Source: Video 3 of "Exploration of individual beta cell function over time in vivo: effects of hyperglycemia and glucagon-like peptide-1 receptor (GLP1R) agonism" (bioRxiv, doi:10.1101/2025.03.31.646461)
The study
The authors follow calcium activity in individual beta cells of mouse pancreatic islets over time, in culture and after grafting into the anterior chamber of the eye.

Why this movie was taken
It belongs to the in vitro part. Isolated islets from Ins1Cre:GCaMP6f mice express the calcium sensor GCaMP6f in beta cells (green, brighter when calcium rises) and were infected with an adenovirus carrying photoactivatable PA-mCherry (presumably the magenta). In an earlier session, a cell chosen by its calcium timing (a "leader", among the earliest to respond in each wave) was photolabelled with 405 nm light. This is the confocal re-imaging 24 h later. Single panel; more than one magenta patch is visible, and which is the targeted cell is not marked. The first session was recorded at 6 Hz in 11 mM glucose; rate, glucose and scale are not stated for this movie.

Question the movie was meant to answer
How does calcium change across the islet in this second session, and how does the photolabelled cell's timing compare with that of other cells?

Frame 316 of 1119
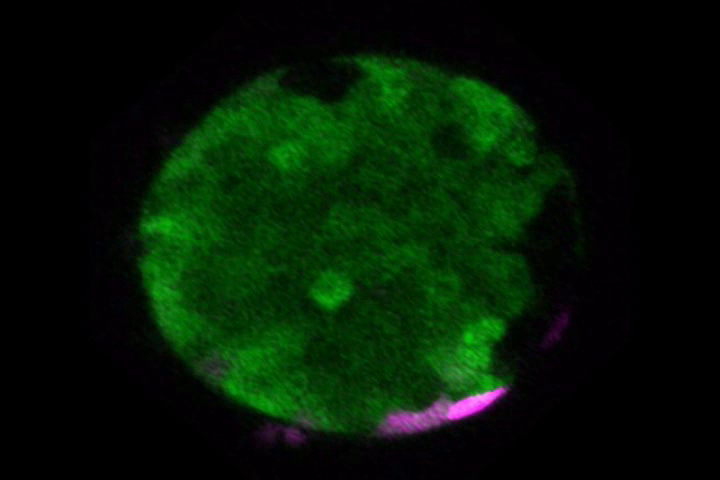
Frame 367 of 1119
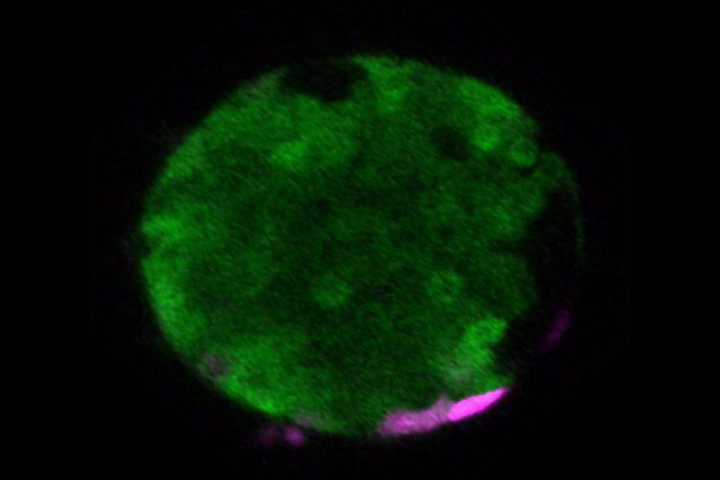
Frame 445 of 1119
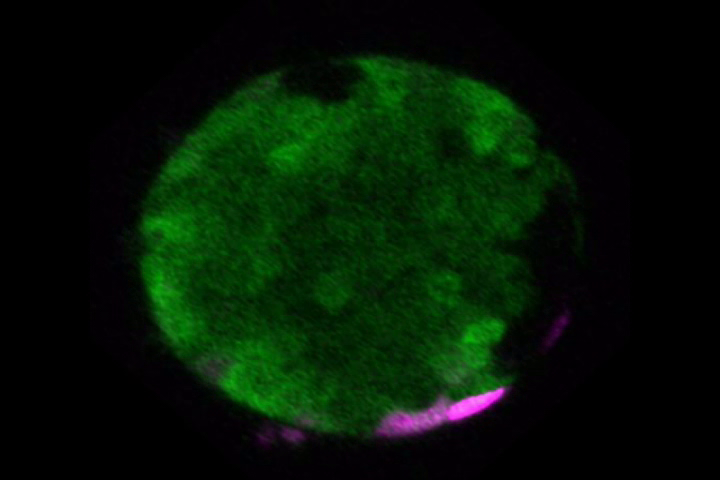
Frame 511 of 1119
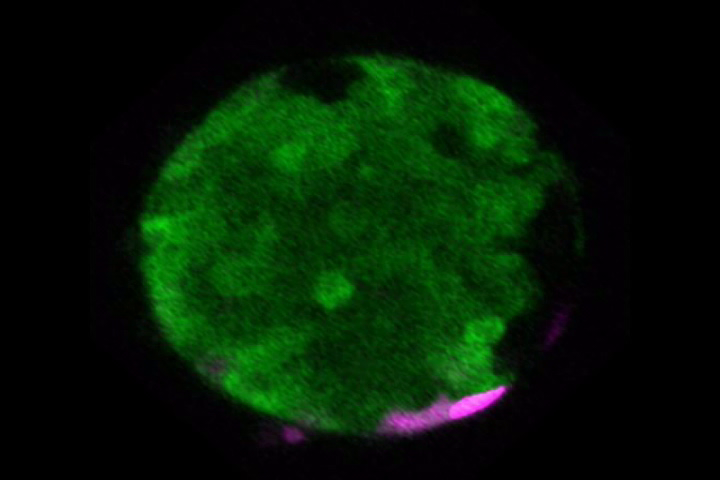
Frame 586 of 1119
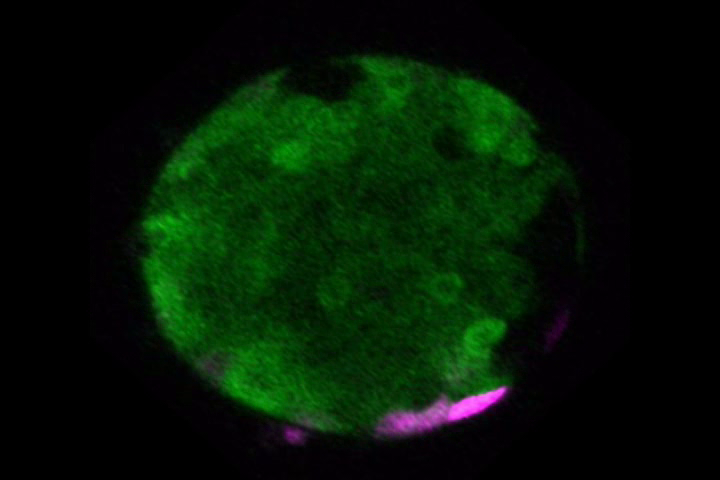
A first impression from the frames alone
The labelled tissue changes its place in the wave within one session. From the notes, in the three rises slow enough to order, the labelled tissue is split at 311 (weaker patch early, bright profile late), early relative to the far rims at 503 (73 and 64 percent against under 15 percent), and behind the core, rising with the rims, at 949. The adjacent cluster shifts too: early at 503, peaking after the core at 949. Core tissue is early in all three. Inference: timing rank may depend on the wave path and vary over minutes, so a change in rank between two days cannot be read as a change of cell identity without the spread within a session. The events are few and coarsely sampled, and the target cell is not marked.

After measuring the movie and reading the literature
Labelled cells' shifting wave order is unproven
The labelled cells' apparent move from early to late within one session comes from coarse sampling and from dividing each region by its own later peak; only 12 of about 100 events show any clear order, and these give no firm sign of a changed place.

The needed test could not be run: ranking each cell in every wave at full rate, on both days. Only every second movie frame is available, in one plane of one islet.

Beta cells in an islet fire in waves, and the source paper calls the earliest cells leaders. A leader region was labelled with light and filmed again a day later. The first reader saw that, in three broad events, the labelled tissue seemed split, then early, then late.

The percentages are in the pixels, but they do not measure lag. Available frames are inferred to be 1.28 s apart, longer than the 0.7 s spread of the published response times, and 97 of 102 events occupy one such frame. In the first and third broad events all ten measured regions pass the paper's 20% threshold in the same frame. The apparent lateness in the third arises because the labelled tissue peaks higher two frames later, which shrinks its percentage; against its usual wave size it is level with core and rims (1.41 and 1.03, against 1.22-1.35). In the first, the bright profile is not late (1.13, core 0.83-0.85). Only the second is orderable, and there the labelled tissue, cluster and core precede the left, top and right rims.

Twelve shorter waves also show an order. The bright profile is ahead of some region in 9 and behind in 1, the weaker patch ahead in 8 and behind in 0. The cluster (10 and 0), core (7 and 0) and lower-left rim (8 and 0) do as well, so the labelled tissue is one of several early regions, not a proven leader. The contrary event, frame 339, is within chance at the loose threshold (0.81 expected) but less so at the strictest (0.11). Counts fall to 3 at the strictest threshold. Three waves with a brighter lower-left rim, and one where the labelled tissue is not ahead, hint at other paths without proving order.

On day 0 the labelled crescent is ahead in 19 events and behind in 2, or 8 and 1 at the strictest threshold. Frame 823 is the one clear wave starting elsewhere.

So a change of place within session 2 is not shown, nor is perfect stability. The paper plots only average response times, so asking for the spread within a session is fair, but this film does not measure it. Changing wave origins are already published in other islets (PMC11820133; PMC10027448). The cause of any variation is untested here.

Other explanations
R1. The labelled tissue really changes place within session 2, about 0.15. For: 339 (bright behind, 1 event), and 257, 349, 535, where the lower-left rim is brightest (0.85-0.98) and the labelled tissue intermediate (0.46-0.88); at 1109 it is not ahead. Against: in those four the labelled tissue is not dark and then late, so amplitude does not prove order; weak patch behind in 0 events. R2. Start site varies from wave to wave in this islet: on day 0, 1 clear event (823, top lit, crescent dark then 0.22) against 8 at the strictest threshold; on day 1 not shown. About 0.6, mostly because published work finds it in other islets. R3. Labelled signal is glow from the cluster: they differ at 725 (cluster 0.81, bright 0.27) and 371; partial glow remains possible, about 0.15 as main cause. R4. Origin out of plane: cannot be tested in 2D. R5. Bright and weak patches are separate cells with different timing: only 339 suggests it, in the noisier patch.

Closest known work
Nearest: PMC11820133 (Jin et al., eLife 2025; passages read). Early-phase cells about 60% retained between oscillations; substantial wave-axis changes in 57% of 25 islets. Same idea that leader rank varies within a session; differs in 3D, >2 Hz and many islets. PMC10027448 (Biophys J 2023; passages read): wave initiators less stable than hubs, wave courses change with time, certain subregions start a large portion of waves; slices. PMC13124488 (same group's protocol; passages read): leaders by average response time. PMC11820101: listing only. Left as new: nothing established; only the caution that this film's available frames cannot test it.

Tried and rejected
Onset ranking at the paper's 20% criterion gave no usable order. Principal components could not separate rise from decay, so next-frame tails were used. My first statement that wave-path variation is shown in session 2 was withdrawn: all 12 orderable short waves have a lower-side or core region ahead, and 257 and 349 are not among them. The day-0 count of 24 and 7 was replaced: 4 of the 7 depended only on the noisy lower-left region, and chance was 7.3 and 0.9. Snapshots 49, 75 and 429 had no clear tail in the unlit area. Video 5 timing maps discarded: mask caught the scale bar.

